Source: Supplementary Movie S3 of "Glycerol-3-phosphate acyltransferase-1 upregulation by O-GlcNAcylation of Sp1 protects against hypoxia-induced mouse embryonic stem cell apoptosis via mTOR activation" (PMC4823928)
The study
The authors culture mouse embryonic stem cells (line ES-E14TG2a) in normal or low oxygen (2.2% O2 in their hypoxic gas). They test what glucosamine, used to feed the hexosamine pathway and the sugar modification O-GlcNAc, does to the cells, and whether lipid metabolism is involved.

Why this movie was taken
It belongs to live imaging of colonies in normoxia, hypoxia, or hypoxia with glucosamine (10 µM in related experiments). The file caption does not name the condition. From the order of three movies it is probably hypoxia with glucosamine, but this is unsure. One panel, grey differential interference contrast, no fluorescent marker; the rounded clusters are stem cell colonies. The methods state images every 10 min for 48 h, but the file has 193 frames, so the real interval per frame is uncertain. No clock or scale bar is seen in the frames supplied.

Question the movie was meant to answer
How does the size of the colonies behave over time in this culture condition, and how does it compare with the other conditions?

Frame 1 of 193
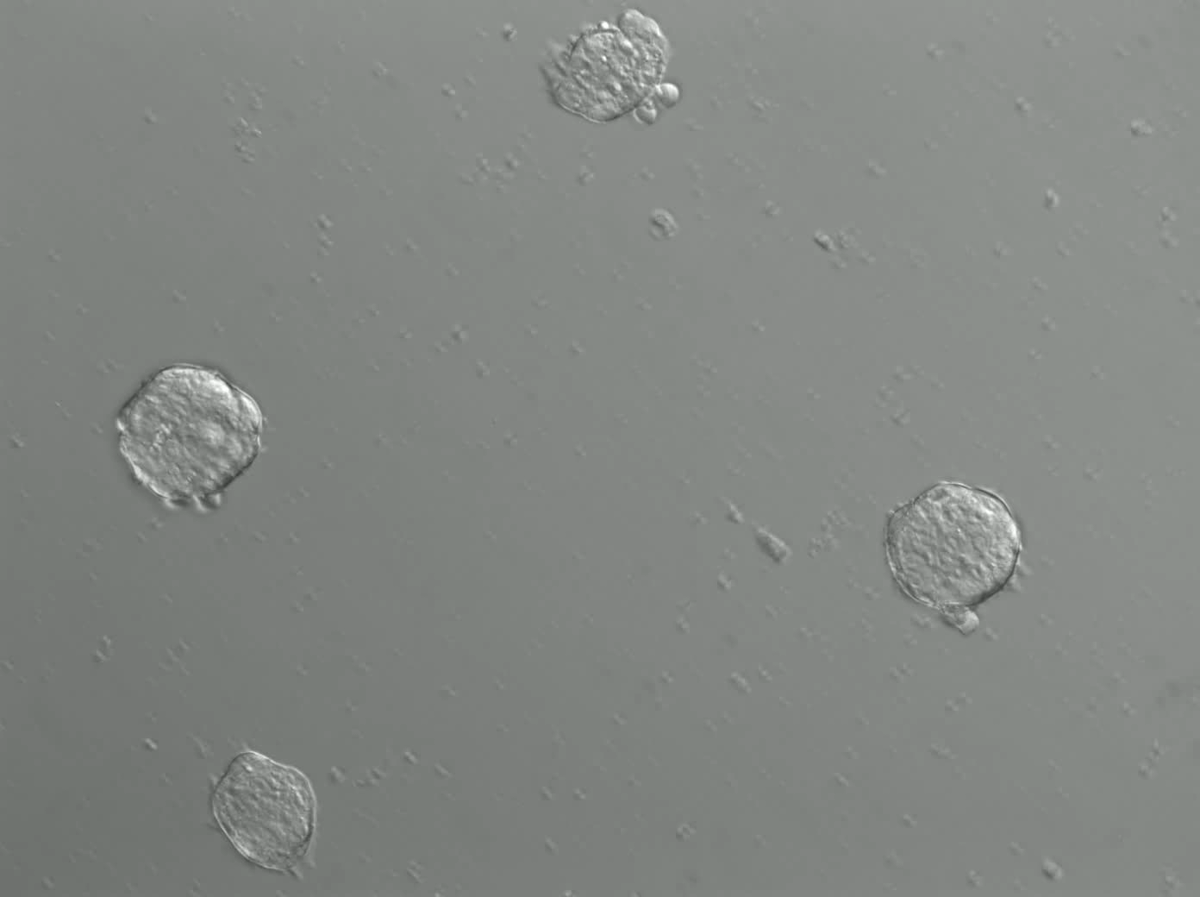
Mouse embryonic stem cells grow as clones: daughters stay attached after division, largely through E-cadherin, and cortical tension pulls the group into a compact dome. Four such colonies are established here, well apart on a surface with no visible feeder layer, so each can enlarge without meeting a neighbour for now. Three are tightly compacted, with a smooth continuous rim and cell borders that are hard to resolve, as expected of undifferentiated cells. The uppermost colony is looser, with rounded cells or large blebs at its edge; these could be dying, dividing or poorly attached cells, and one frame cannot separate them. A few smaller bulges also sit on the margins of two compact colonies.

Colony size reflects division minus death and shedding, although flattening can also widen the outline. In other work, these cells divide about every 10 to 15 hours, and low oxygen stabilises HIF-1α and shifts metabolism further toward glycolysis. Glucosamine enters the hexosamine pathway downstream of its rate-limiting enzyme, GFAT, raising UDP-GlcNAc, which OGT uses to add O-GlcNAc to proteins. The experiment asks whether this supply alters growth in hypoxia. The movie probably shows that combination, but this starting frame reveals neither oxygen level nor O-GlcNAc, only multicellular colonies, mostly intact.

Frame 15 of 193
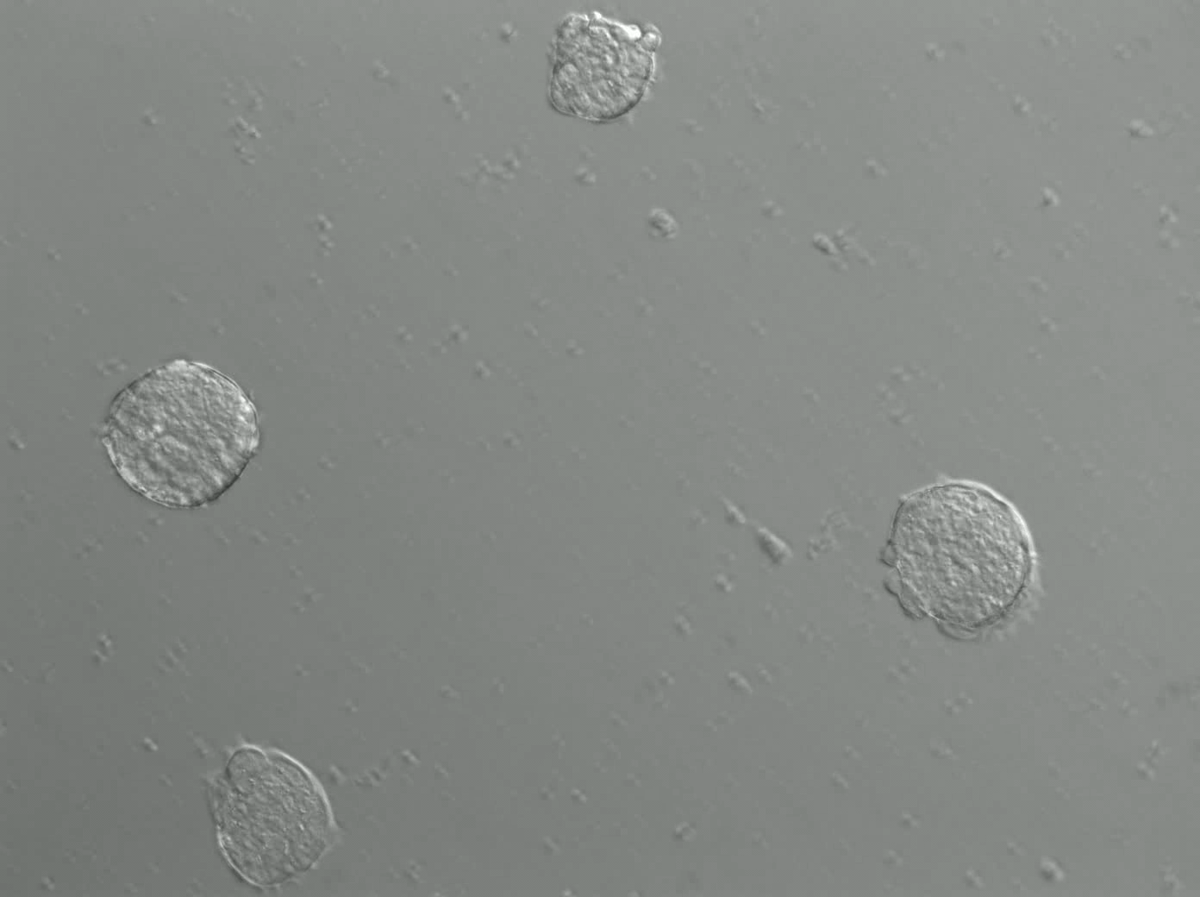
The compact colonies are gaining area while their surface cells stay mechanically restless. The gains are uneven: the lowest colony widened by about a third and the right-hand one by a quarter or more, but the left one by under a tenth. At 10 to 15 min per frame, a cell cycle of 11 to 14 h (PMC6541595) would widen a dome of constant shape by only about 8 to 16%. Spreading has therefore probably added to division in the two faster colonies; the right-hand one now has thin, ruffled margins, as if edge cells are gripping the substrate. No individual division can be resolved.

The rounded bulges mostly come and go. On the left colony the first set vanished, a new cluster swelled from the opposite side, and that side was nearly smooth again by now, with no matching detached bodies left nearby. This favours blebbing or transient rounding of living edge cells over the death suggested earlier for such bulges. In blebs, pressure pushes membrane off the actin cortex, then rebuilt actomyosin pulls it back; dividing cells often do this too.

The uppermost colony keeps reshaping, with its original protrusions replaced by others, and shows no clear growth. It may be balancing division against loss, or simply lagging.

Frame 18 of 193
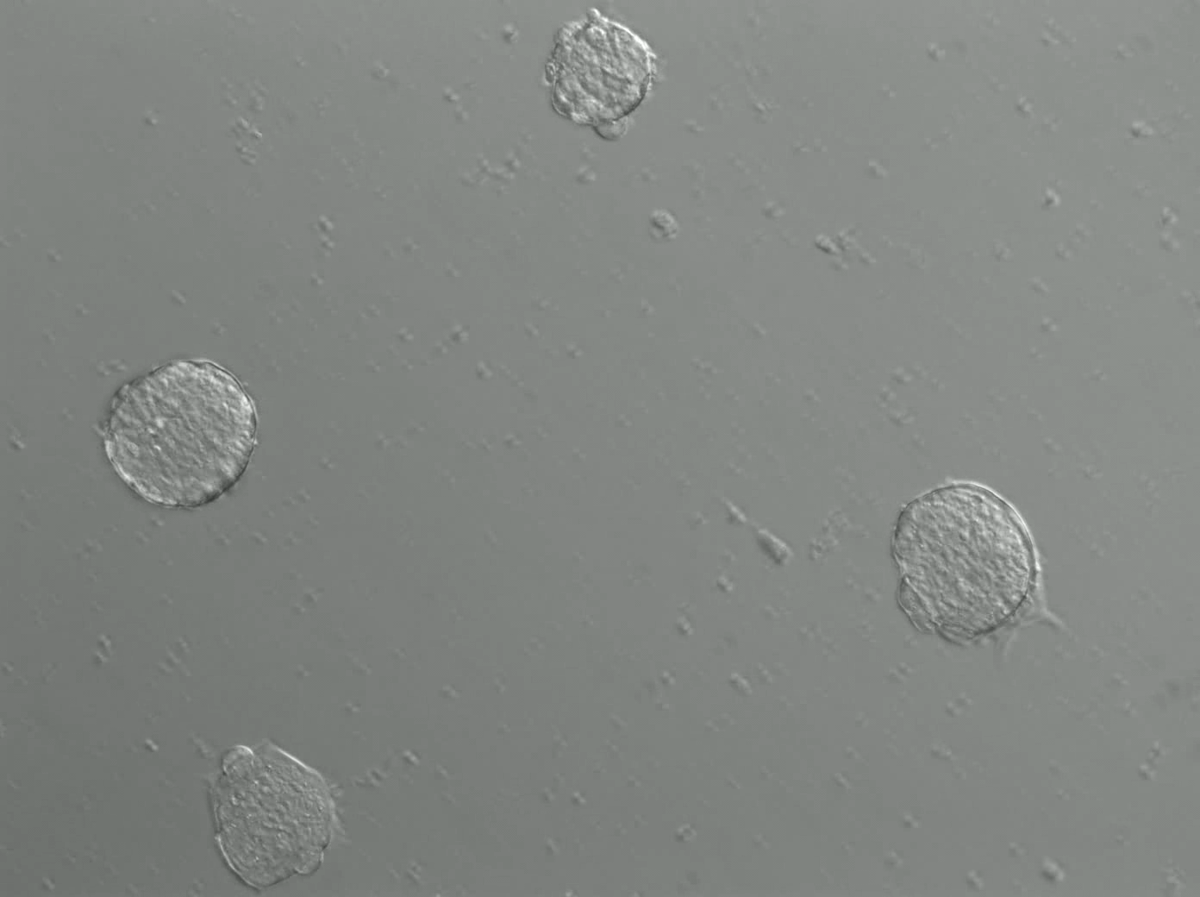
Cells at the base of the right-hand colony are now gripping and exploring the substrate. The ruffled fringe noted earlier has grown over successive frames into a pointed, forked protrusion reaching beyond the rim. Such extensions are usually built by actin polymerisation and anchored through integrins. Because the dome above stays compact, this looks like local spreading by a few basal cells rather than the colony flattening. It could be an early step toward migration or differentiation, but shape alone cannot show that.

On the opposite flank of this colony, the bulges flattened, swelled again, then settled into one broad lobe, a reversal within single frames that supports blebbing or cell rounding over shedding. The uppermost colony likewise lost its large bulges on one side and gained one on the other, while the lowest has a thin fringe and a new lobe.

No colony measurably enlarged, so these changes reflect edge mechanics rather than growth, which is slower than this interval can reveal.

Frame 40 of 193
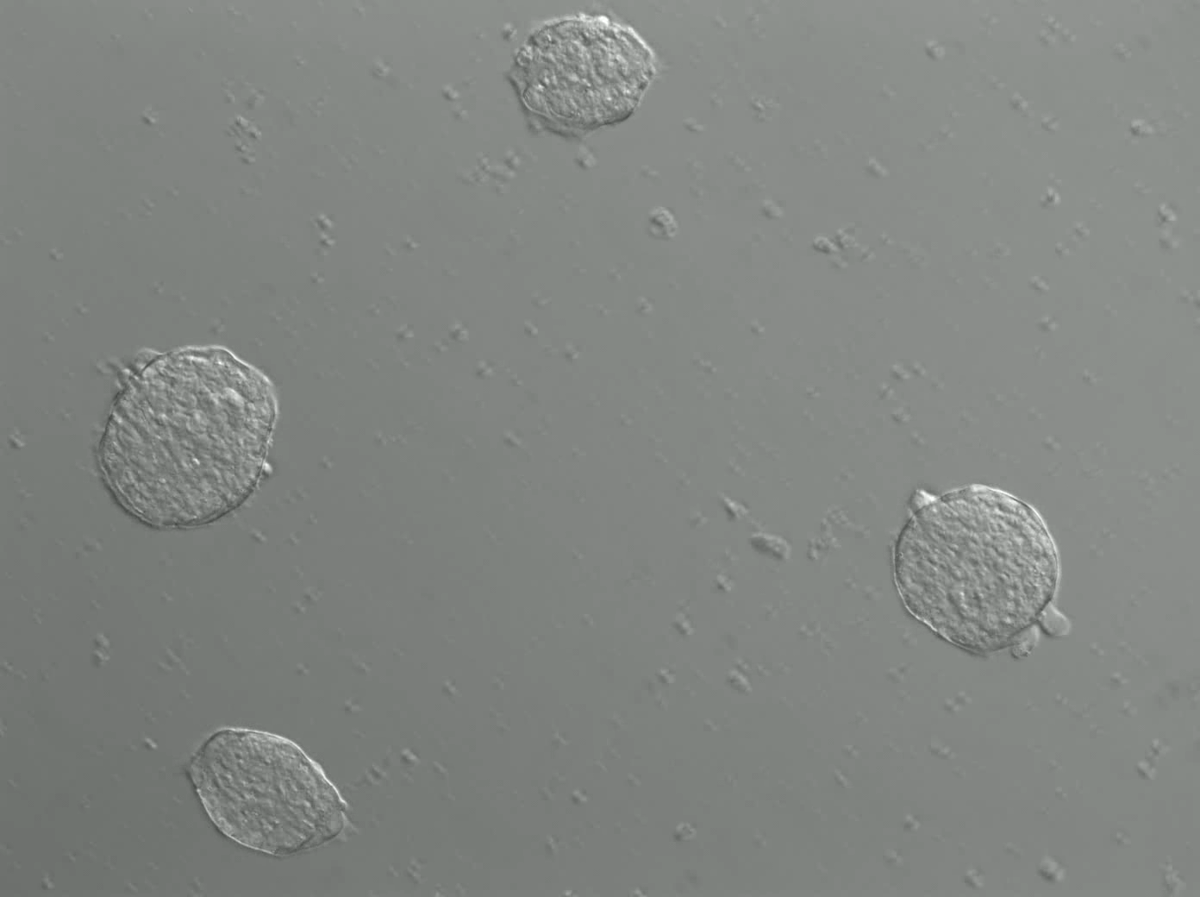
Expansion is now outpacing the edge fluctuations. The left colony has widened steadily to roughly 1.4 times its earlier projected area, and the right-hand one has gained about 15%. Over some 4 to 5.5 h, known division rates would widen a dome of constant shape by about 13 to 26%. Division and cell growth could therefore account for the right-hand gain, whereas the left colony has probably flattened as well.

The uppermost colony has also expanded and replaced its knobbly outline with a continuous rim, so its earlier lag was temporary; its loose edge cells were probably drawn in by E-cadherin adhesion and cortical tension.

The lowest colony mostly reshaped: large lobes swelled, then were reabsorbed, leaving a smooth lemon shape with little net gain. Its pointed ends may be anchored to the substrate and under tension.

On the right-hand colony the forked protrusion has gone and rounded lobes now occupy that flank, which weakens the idea of early migration. A small bud on the left colony has persisted, unlike the passing bulges, and could be an extruded cell or fragment.

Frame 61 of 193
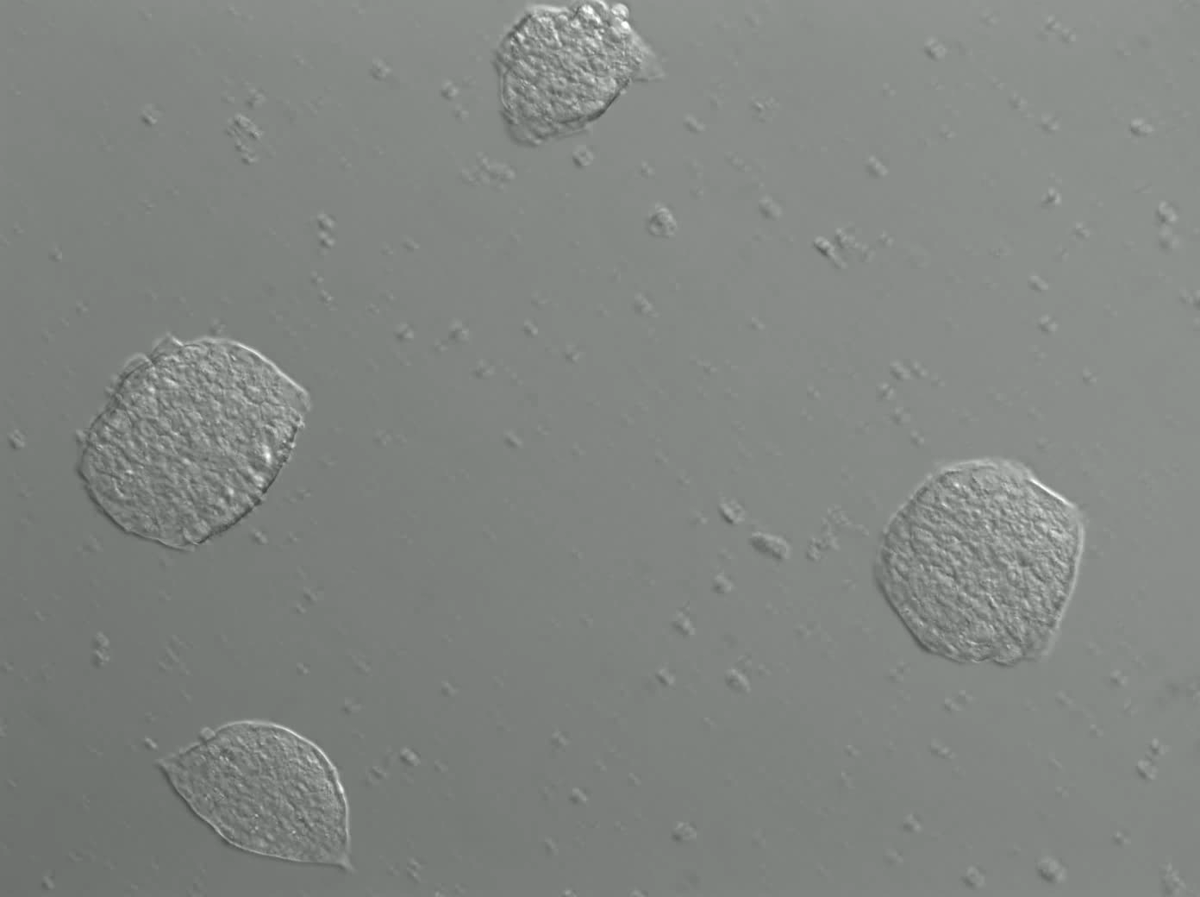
The colonies are spreading as well as growing. The right-hand colony has reached roughly 1.4 times its previous area, and the left and lowest colonies about 1.3 times. At 10 to 15 min per frame this took about 3.5 to 5 h, during which known division rates would enlarge a dome of constant shape by at most about 25%. Flattening has therefore probably contributed. The right-hand colony fits this: its lobes disappeared, then it widened steadily through the rest of the interval and gained thin margins, probably as basal cells gripped the substrate. Small rounded bodies appeared just inside its rim and were gone by the next views; they may be mitotic cells, but dying cells would look similar.

The lowest colony, which had barely grown before, now gains area, and its ends have sharpened into tips, supporting anchorage under tension.

The uppermost colony has a knobbly edge again and a thin, spreading flap, so the compaction I inferred earlier was not lasting. It now touches the field edge, so its growth cannot be judged.

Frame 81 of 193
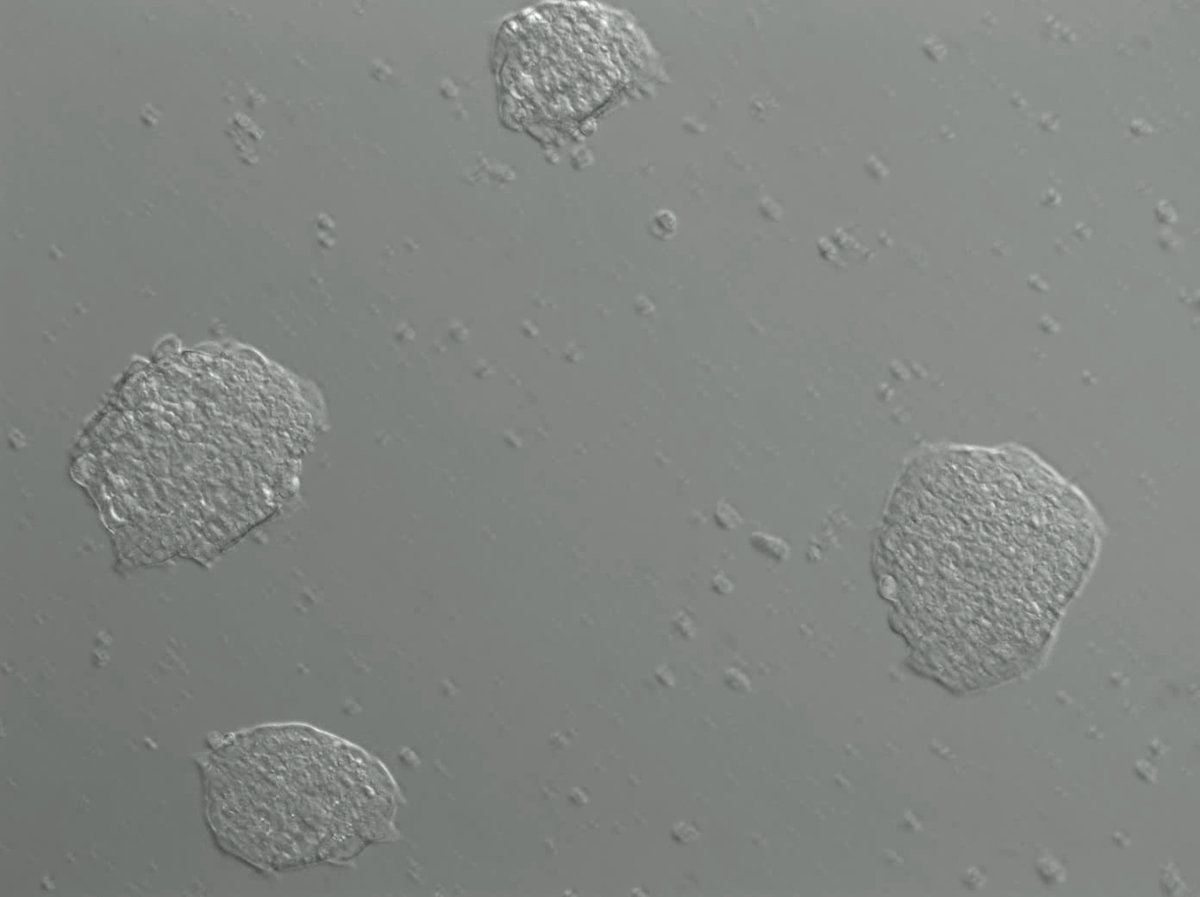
The colonies are still enlarging, but their edges are now less compact. The lowest colony shows the mechanics best: one pointed end let go within a couple of frames and that flank rounded up, then the opposite side spread into a broad, thin apron. The rapid recoil supports the earlier idea of anchored tips under tension. With adhesion lost at one end and lamellipodium-like spreading at the other, the whole colony shifted while gaining roughly 1.2 times its area. A small cluster of rounded bodies persists on its released side, so these may be extruded or dying cells rather than transient blebs.

The right-hand colony gained about 1.3 times its area and the left about 1.2 times. Division alone could nearly explain the left and lowest gains, while the right-hand colony has probably flattened further. The left colony's smooth rim has become scalloped and angular, with a thin flap, suggesting that substrate grip is locally winning over cortical tension. The uppermost colony developed loose, rounded bodies along its lower margin that have persisted, so some cell loss may offset its growth.

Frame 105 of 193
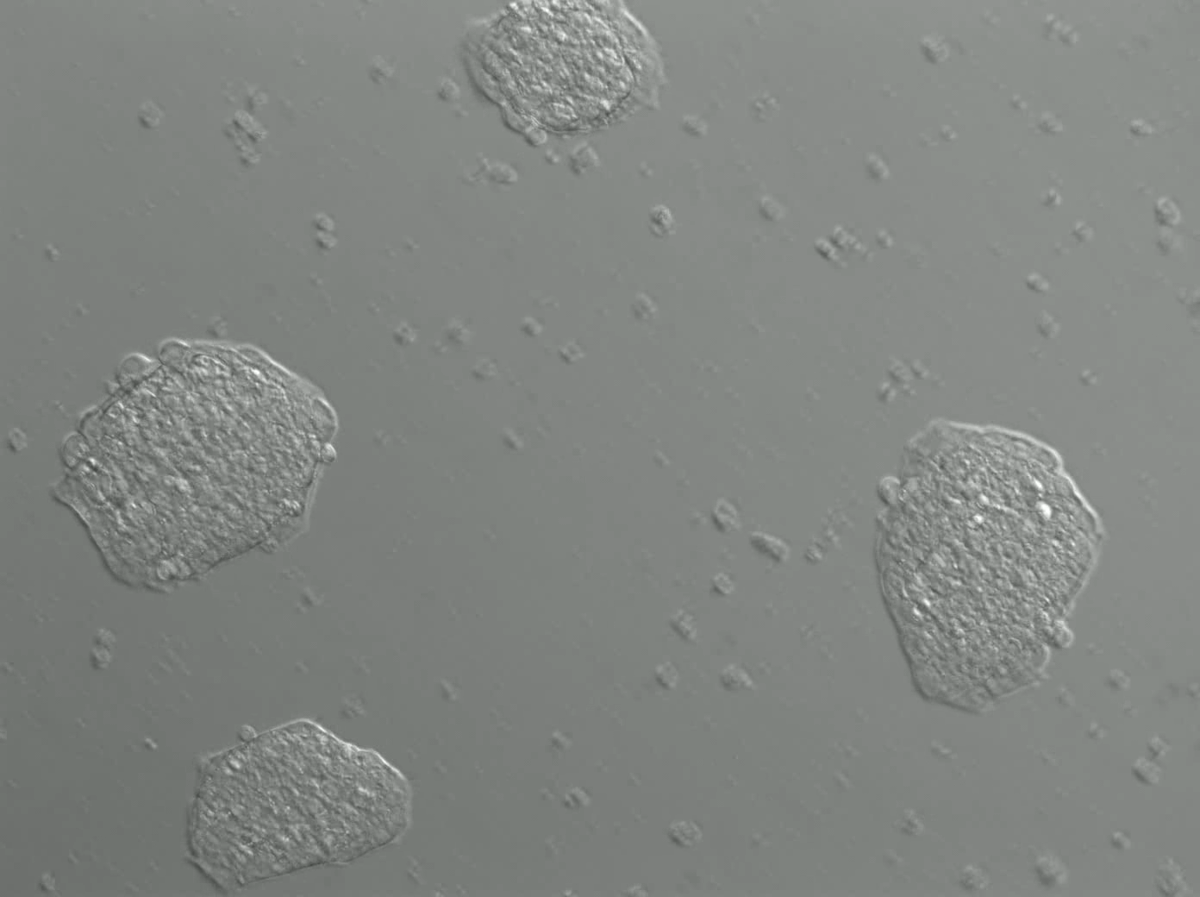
Expansion has slowed to a pace that division alone could supply. Over about 4 to 6 h, the left colony gained roughly 1.2 times its area and the right-hand and lowest colonies nearer 1.1 times, so extra flattening or cell loss need not be invoked.

Edge cells are still renegotiating their grip. On the left colony, a ragged flank straightened into a smooth, slightly concave rim between two pointed corners, the shape expected if a contractile actin cable pulls between adhesion sites. Clear, rounded lobes on its opposite side lasted through many frames, too long for single blebs, which in other cells retract within minutes; they are more likely rounded cells or repeated blebbing. The lowest colony retracted its apron and drew out a new tip elsewhere, while its cluster of rounded bodies dwindled.

The uppermost colony's lower rim has cleared, leaving a few bodies just outside, so my inferred cell loss stays unproven. Small refractile bodies now sit over the right-hand colony, possibly dying cells, though mitotic rounding cannot be excluded.

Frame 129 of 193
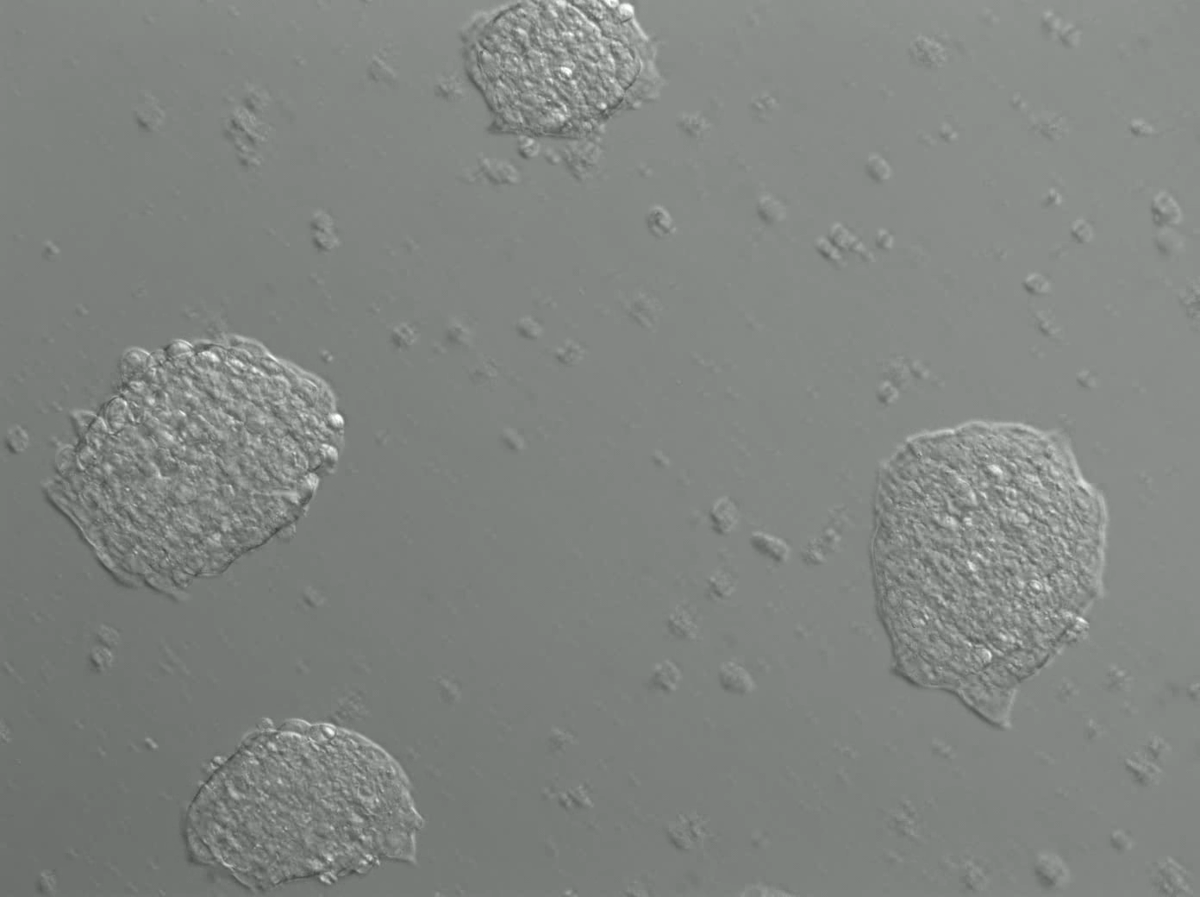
Colony spreading is slowing further, and the left colony is slowing first. Over roughly 4 to 6 h, the right-hand and lowest colonies gained about 10 to 13% in projected area, but the left only about 5%. Known division rates would give a dome of constant shape about 14 to 29%, so division may have slowed, or new cells may be piling upward or being lost. The outline cannot separate these.

The lowest colony drew out a fresh tip opposite the one noted earlier, and this has broadened into an angular, flat corner. The right-hand colony resorbed most of its lobes, then drew out its lower end into a point, probably through a few adherent basal cells. The left colony's concave rim has endured between its corners, supporting a stable contractile edge.

Rounded cells briefly clustered inside the left colony and were gone within an hour or two, while the right-hand colony's refractile bodies changed position rather than accumulated. This favours transient rounding, perhaps mitotic, over widespread death, without excluding it. New rounded bodies now line the left and lowest rims; their fate is unknown.

The margin of a fifth colony has begun to advance into view from beyond the lower field edge, so not every colony here is losing pace.

